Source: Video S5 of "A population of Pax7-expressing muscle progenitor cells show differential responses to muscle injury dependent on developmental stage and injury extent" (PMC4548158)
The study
The authors injure trunk muscle of anaesthetised zebrafish larvae with a needle, at different ages and with different wound sizes, and follow the repair and the muscle progenitor cells.

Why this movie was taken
It films a living pax7a:eGFP larva (pfe;mitfa mutant background, with reduced pigment) given a small injury at 7 days post-fertilization (dpf). A sharpened tungsten wire was aimed at the centre of the 12th ventral myotome (muscle segment). A companion movie shows a larva injured at 4 dpf. Single grey-scale panel: bright signal is eGFP driven by the pax7a promoter. Pax7+ cells were previously described at the myosepta, the boundaries of the myotomes. Each frame is a confocal projection of 1 µm slices from skin to neural tube, every 30 min, starting 30 min after injury; the printed clock runs 0.5 to 16.0 h (probably time after injury; not stated). Drift was corrected by software. Left is anterior, top is dorsal. The wound is not marked; no scale bar.

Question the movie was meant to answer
Do GFP+ cells change in shape, position or number after a small muscle injury at 7 dpf, and if so, when and where?

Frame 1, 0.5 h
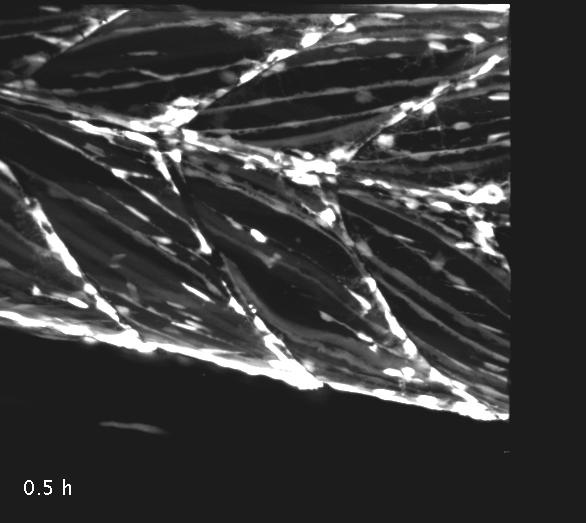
The pax7a:eGFP reporter marks muscle progenitors, the larval counterpart of satellite cells, in trunk muscle built of repeated myotomes. Fibres in each myotome run lengthwise and anchor on the collagen-rich myosepta. In other work, these progenitors mostly rest on the septa and along fibres, dividing little until growth or damage calls them to divide, differentiate and fuse into muscle. The needle wound tests whether a few broken fibres are enough to draw them out, and from where.

Half an hour in, the population still looks largely resting. Most strongly labelled cells lie flattened end to end along the vertical septa, the horizontal septum and the ventral edge of the muscle, while fewer slender ones lie between fibres, aligned with them. Dimmer GFP fills whole fibres, probably protein inherited from progenitors that fused, though weak promoter activity could also explain it.

The wound is unmarked. The middle ventral myotome is a candidate, because it has a wide unlabelled area with faint specks and irregular, weakly labelled fragments, but intact fibres without GFP would look equally dark. One compact bright cell lies inside it, and a few tapered cells sit near its posterior septum. A single time point cannot show whether they are responding or were already there.

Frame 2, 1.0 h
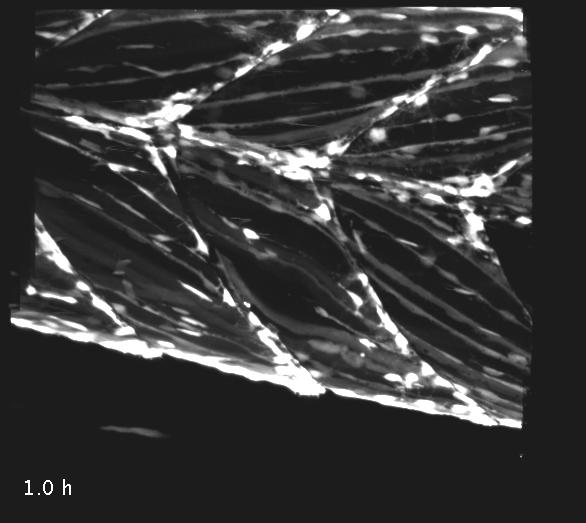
The progenitors stay mostly in place an hour after the needle, but a few near the suspected wound may be starting to change shape. Along the septa, horizontal septum and ventral edge, the same strongly labelled cells keep their positions relative to each other, and the compact cell inside the middle ventral myotome has not clearly moved. On that myotome's posterior septum, one cell now has a thin process reaching into the segment, toward its tapered neighbours. Just across the septum, a dim, blunt cell has become slender with a fine tip. Such remodelling would fit actin-driven probing of the surroundings, though half an hour of drift through the projected depth could produce a similar change.

Ventrally in the same segment, the weakly labelled fibres look patchier, as damaged fibres might, which weakly supports this wound site. However, a strikingly unlabelled patch now coming into view behind the next posterior septum leaves the location open. No division is visible.

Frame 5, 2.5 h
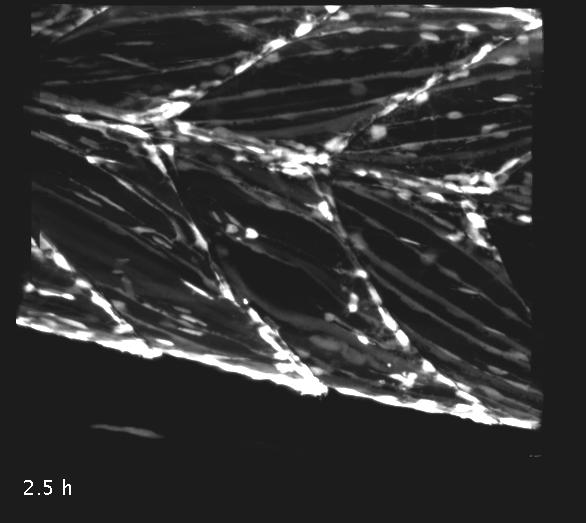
Weakly labelled fibres crossing the middle ventral myotome are being lost while the wider progenitor population stays at rest, which makes this segment the likely wound site. Beside the stationary compact cell a broad fibre breaks into patches by 1.5 h and narrows toward thin threads. Its region keeps about a third of its 1.0 h signal by 2.0 h, against roughly 70 to 90% in muscle elsewhere, so bleaching alone cannot explain the loss. In other larvae, fibres disrupted by a needle also lose GFP quickly (PMC4920144).

Short slender profiles become distinct there, and by 2.5 h a dimmer rounded body sits against the compact cell. It could be a recruited progenitor, a fragment of dying fibre or a cell newly brought into the projection; no division is visible. Near the posterior septum, tapered cells become more compact, as if retracting processes, but none clearly leaves. Just across it, the slender cell noted at 1.0 h looks dim and blunt again.

In the anterior neighbour, a hook beside the shared septum appears only at 2.5 h, while nearby outlines double, so brief movement during the scan is likelier than cell bending.

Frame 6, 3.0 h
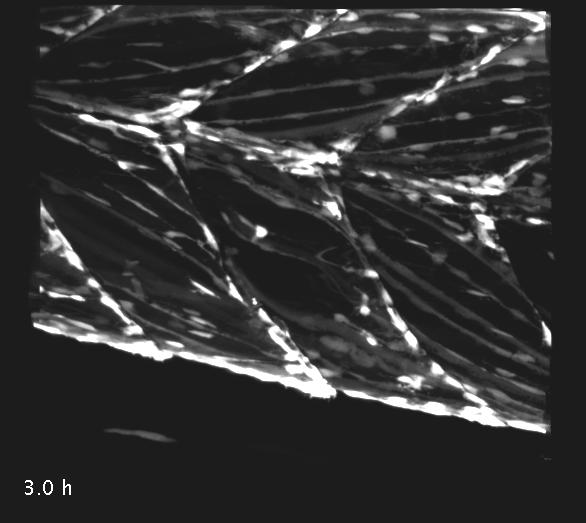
The progenitors remain mostly in place at 3 h, while the finer structures around the suspected wound keep changing. In the middle ventral myotome, the dim rounded body beside the compact cell is no longer distinct. The slender profiles there now bend toward that cell, which looks more angular but has barely moved relative to the septum. The body may have flattened into a process, broken down if it was fibre debris, or left the projected depth; its short life weakens the case for a newly arrived progenitor.

In the anterior neighbour, the hook seen at 2.5 h has gone, and a smoothly curved tail on a cell there, present since 1.5 h, looks unchanged. A similar faint hook now appears inside the middle myotome near its posterior septum. Because such hooks occur in both segments, they are poor evidence of damage: a brief movement during the scan could make them, as could a recoiling fibre edge or a fine cell process. Faint remnants of fibre still cross the segment. The tapered cells near the posterior septum, now a two-lobed upright shape, stay put, with no visible division or migration.

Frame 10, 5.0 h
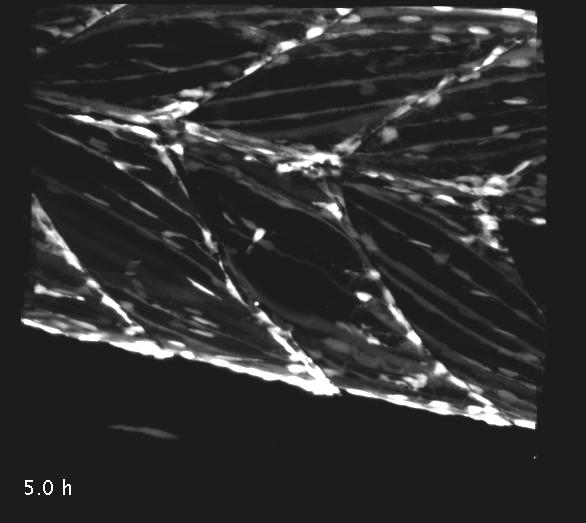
Progenitor-like cells inside the middle ventral myotome are now remodelling more clearly, while the fibre beside them has withered to a thread, which strengthens this segment as the wound site. By 5.0 h the region that fibre crossed keeps about a tenth of its 1.0 h signal, against half to two-thirds elsewhere, and the wavy thread runs from beside the interior cell to the cells at the posterior septum.

Near that septum, a two-lobed cell, upright at 3.5 h, draws into one compact body by 4.0 h and is a smooth oval lying across its former axis by 5.0 h. This probably reflects contraction of a single activated cell, although two overlapping cells could look similar. Rounding can precede mitosis, but no daughters appear. A neighbouring septal cell keeps fine processes extended into the segment while its body stays anchored, consistent with sustained probing. More ventrally, a second cell flattens and grows small branches. The interior cell elongates and puts out a ventral process without migrating.

The faint hook noted at 3.0 h was gone by 3.5 h, so it was transient and weak evidence for damage. The response so far is mainly shape change, with no clear rise in cell number.

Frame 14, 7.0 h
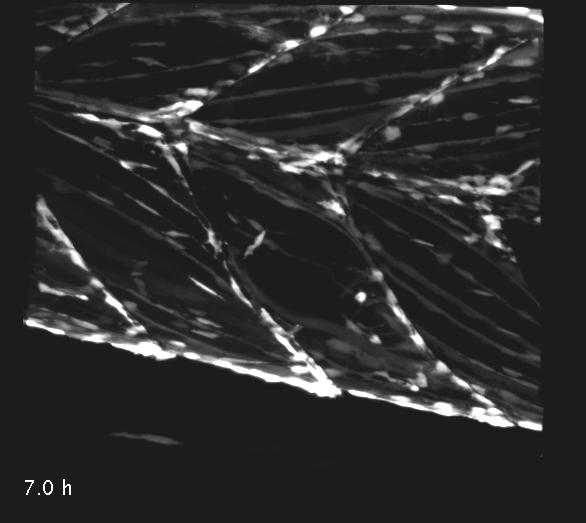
Progenitors on the anterior septum and at the ventral end of the posterior septum now join the response, so activation involves both septa bordering the suspected wound. The anterior septal cell opposite the interior cell alternates: slightly rough at 4.5 to 5.0 h, smooth at 5.5 h, rough again at 6.0 h, and angular with several short processes at 7.0 h, its body anchored throughout. Such on-off probing is probably actin-driven, perhaps guided by signals from damaged fibres, though neither is shown here. Further ventrally on that septum, a small protrusion lengthens into the segment by 6.5 h. The interior cell gradually thins into an angular spindle with forked ends, without clear displacement.

At the ventral end of the posterior septum, a clump of rounded cells loosens from 5.5 h, and a chain of labelled profiles extends anteriorly from it along the fibres, as if a cell were beginning to move out.

Near the posterior septum, the oval cell becomes rounder, with fine strands around it. It has stayed compact for about three hours without visible daughters, making mitotic rounding less likely; a contracted, probing cell fits better. Septal cells in other segments largely keep their shape, with no clear rise in number.

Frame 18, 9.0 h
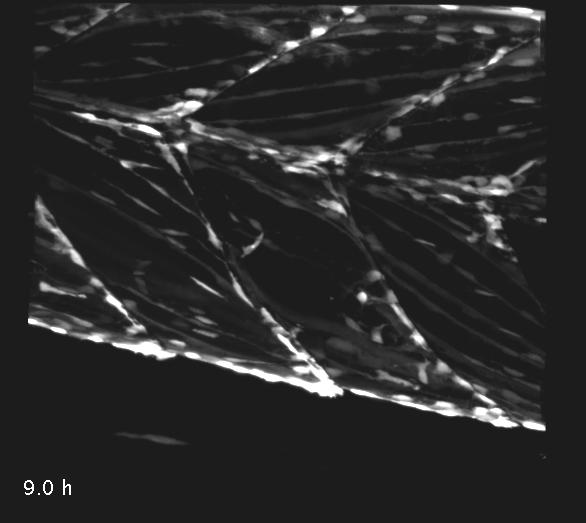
Most progenitors around the suspected wound keep reshaping in place, but at the ventral end of the posterior septum one now appears to move out. From the loosening clump there, labelled material fills the chain along the fibres at 7.5 to 8.5 h, and by 9.0 h a long body lies anterior to an upright neighbour that stays behind. This is the first good sign of a change in position, probably one cell crawling along fibres, although separation of overlapping cells or an unseen division could look similar.

The interior cell sends its ventral process toward the anterior septum at 8.0 to 8.5 h, then thickens into it and bows into a crescent by 9.0 h, its body shifting less than a cell's width. Near the posterior septum, the compact cell stays rounded, while a small cell ventral to it broadens into a crescent beside a dark, rounded space. Such cells may be moulding themselves around unlabelled objects, perhaps fibre remnants or phagocytes, but neither is labelled here.

On the anterior septum, the angular cell is smoother by 7.5 h, hooks its ventral tip at 8.0 to 8.5 h, and is a spindle again by 9.0 h, so it probes transiently and stays anchored. Septal cells farther away are largely unchanged, and no division is visible.

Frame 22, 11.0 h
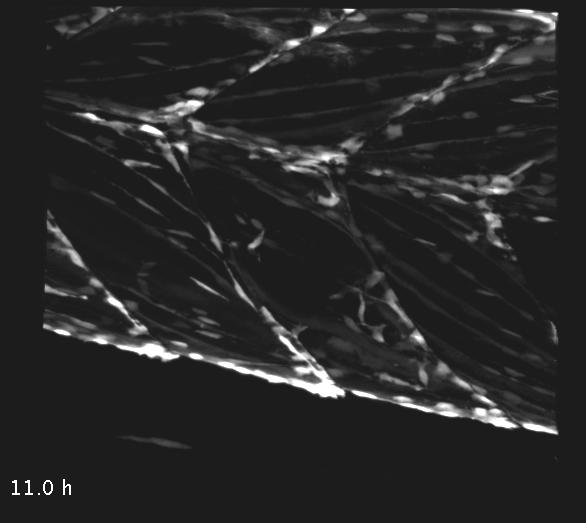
The compact progenitor beside the posterior septum of the middle ventral myotome switches from contracted to moving. It stays rounded until 9.5 h, then by 10.0 h extends a process ventrally, and by 10.5 h most of its labelled body has shifted down that process by about one cell diameter. By 11.0 h it is a slender upright body reaching the small crescent cell below, which has become angular. A leading process followed by the cell body fits migration, and hours of rounding without clear daughters argue against mitosis, although overlap could hide a second cell. The fine strands at its dorsal tip run into an oblique process from the neighbouring septal cell, so they may belong to that cell rather than make this one forked.

The response also widens within this segment. At the dorsal end of the same septum, a flat cell bends into a hook by 10.5 h and holds it at 11.0 h. On the anterior septum, the ventral protrusion forks at 9.5 to 10.0 h and is a single tapered process again by 11.0 h. A small labelled spot appears between that septum and the interior cell by 10.5 h. The last thread of the damaged fibre is no longer measurable across the segment's middle. Septal cells elsewhere remain quiet, and cell number shows no clear gain.

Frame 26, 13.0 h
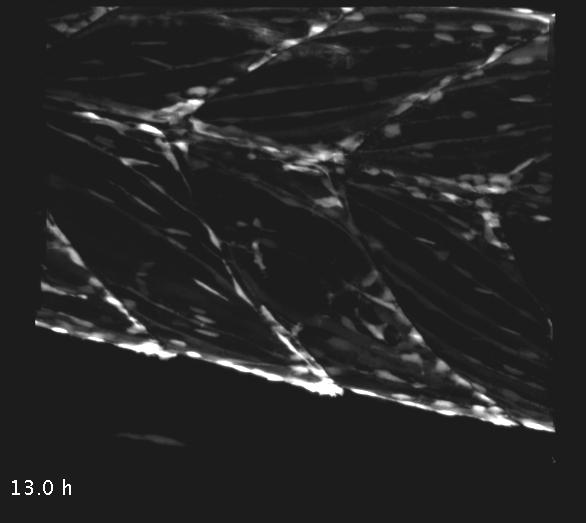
The progenitors around the suspected wound keep remodelling and shift within the segment, and one loses its separate outline. The formerly compact cell shortens to a small oval by 11.5 h, lying ventral to its old site. By 12.0 h it forms a continuous arc with the crescent cell below, curving around a dark space, and by 13.0 h only a fading strand remains above one longer body. The two may have fused, but overlap, thinning or movement out of the projected depth would look the same. The neighbouring septal cell thickens its oblique process into the segment, consistent with anchored probing.

The interior cell tightens into a bright spot with a fainter part below at 12.0 h, and by 13.0 h most of its signal lies in the upright lower part, over one compact-cell diameter ventral to the spot. A leading process filled by the cell body would explain this; a division is possible, but no clear pair of daughters separates. From 12.0 h a thin strand also bridges the space between this cell and the anterior septum, and it persists.

More ventrally, an upright cell hooks its dorsal end by 12.0 h and lies lengthwise by 13.0 h, perhaps aligning with fibres. The dorsal hook noted at 11.0 h has retracted into a wedge. Distant septal cells stay quiet.

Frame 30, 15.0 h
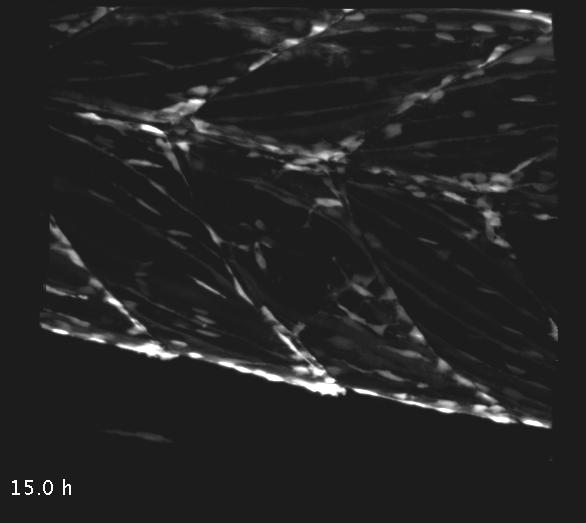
The progenitors beside the posterior septum of the middle ventral myotome shift from probing toward entering the segment, probably along surviving or damaged fibres. The oblique process that stayed anchored through 13.0 h thickens into a spindle inside the segment by 14.0 h while its link to the septum thins. By 15.0 h almost no signal joins them, and the spindle lies clear of the triangular cell on the septum. This is the best sign yet of a cell leaving that septum, though two overlapping cells separating, or a division missed between frames, could look similar. A dimmer septal cell just dorsal also swings its body into the segment by 14.0 h and touches the spindle, which sends a thin process dorsally from 14.5 h.

Below, the merged crescent becomes two bodies joined by a narrow waist from 14.0 h, a spindle and a small wedge. Two bodies merged into one outline and two emerge, which favours overlap of two cells over the fusion considered at 13.0 h. The more ventral cell lengthens and stays aligned with the fibres, as a progenitor preparing to differentiate might, but no new fibre is evident. At the septum's dorsal end, the flat cell sends out a thin process from 14.5 h. Distant septal cells remain quiet.

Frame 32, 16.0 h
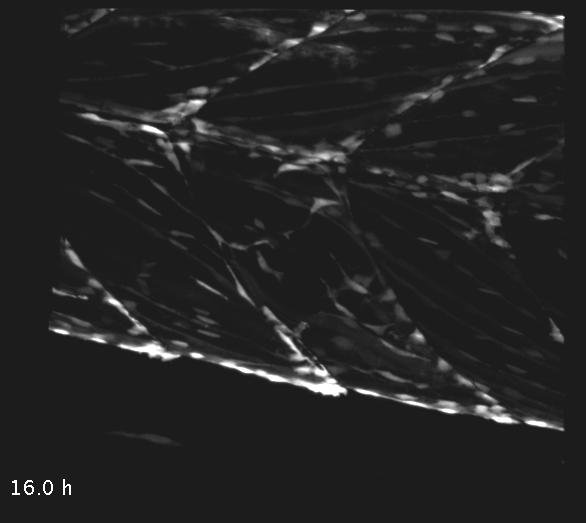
The progenitors around the wounded segment now extend processes across its interior, ending the movie with the widest response so far. The cell at the dorsal end of the posterior septum lengthens its thin process anteriorly, while labelled segments beside the anterior septum thicken and join into a line. By 16.0 h the two nearly meet in a chain edging a large unlabelled area. The cells may be tracing the border of damaged or surviving fibres, though projection could align processes lying at different depths. The interior cell bends and sends a tail posteriorly, and a flat cell on the horizontal septum tapers into the segment, suggesting that this septum may contribute too.

Near the posterior septum, the spindle becomes branched but stays clear of the triangular septal cell it was linked to, so its departure persists for at least an hour. It still touches the dimmer cell that swung in from farther dorsally, so it is in contact with another progenitor rather than isolated. Below it, a gap opens between the two bodies that had shared a narrow waist, further weakening fusion. Distant septal cells stay quiet. Over 16 h, the visible response is local: shape change joined by short moves into the segment, without clear division or labelled fibre replacement.

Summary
Pax7a:eGFP progenitors rest along the myosepta, the horizontal septum and between fibres, where they could serve as a local reserve for muscle repair. From 0.5 to 5 h most stayed almost still, while a weakly labelled fibre in the middle ventral myotome broke up and withered to a thread. Its region kept about a tenth of its 1 h signal at 5 h, against half to two-thirds elsewhere, so this segment probably held the wound. By 5 h, a cell near its posterior septum had contracted and others had put out processes. An anterior septal cell roughened and smoothed repeatedly. Between 5.5 and 9 h, a cell near the ventral end of the posterior septum apparently moved out along the fibres. Between 9.5 and 13 h, the compact posterior cell and then the interior cell shifted about one cell diameter or more, each extending a process that its body followed. From 14 to 16 h, a spindle separated from the posterior septum, and processes from its dorsal end and from near the anterior septum nearly met. Cells probably probed the damaged tissue through actin-driven protrusions, which no marker here reports. Labelling dimmed in the whole field, and also in the uninjured 7 dpf larva, so bleaching limits any reading of GFP loss. No clear division or new labelled fibre was evident; in other larvae with small wounds, new fibres form only from about a day after injury (PMC4920144).

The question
The movie answers it largely for shape, partly for position and poorly for number. Shape clearly changes: GFP+ cells in the presumed wounded myotome are little altered at 1 h, contracted or angular by 5 to 7 h, curved by 9 to 12 h, and elongated or branched in the segment at 16 h. Position changes later and over short distances: along fibres ventrally from 5.5 to 9 h, inside the segment from 10 to 13 h, and off the posterior septum by 15 h, still clear of its septal partner at 16 h. Each move could be overlapping cells separating. Number shows no clear rise, and overlap in projection and 30 min intervals could hide a few divisions. Change over 2 h is larger beside the posterior septum and around the interior cell than in neighbouring segments. In the uninjured 7 dpf companion, some septal cells also round up or break into shorter shapes, so mild septal reshaping alone is not a wound response; branched cells crossing a segment were not evident there. One larva per condition and an unmarked wound leave the cause inferred.

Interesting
1. Cells near the posterior septum curve around rounded dark spaces (7 to 16 h). They may be wrapping phagocytes or retracted fibre ends. In other larvae, leukocytes enter muscle wounds within 2 h (PMC4920144), so phagocytes are plausible. The spaces are fairly clear, their identity unknown. Macrophage and membrane reporters, viewed in single slices, would test this.

2. One compact cell stays rounded for about five hours, then extends a process at 10 h, moves down it, merges in outline with a neighbour by 12 h, and two bodies are again distinct from 14 h. This could be a switch from contracted to migratory behaviour followed by overlap rather than fusion. Confidence is moderate because identities are lost while the cells overlap. Sparse labelling with nuclear and actin reporters at shorter intervals, plus myosin inhibition, would separate migration, fusion and division.

3. Processes from the posterior septum's dorsal end and from near the anterior septum form a near-continuous chain bordering an unlabelled area at 16 h. Cells may follow surviving fibres or matrix, or contact each other. Confidence is low because depths are projected together. Three-dimensional imaging with fibre and laminin labels, continued beyond 16 h, would show whether they touch and later fuse.

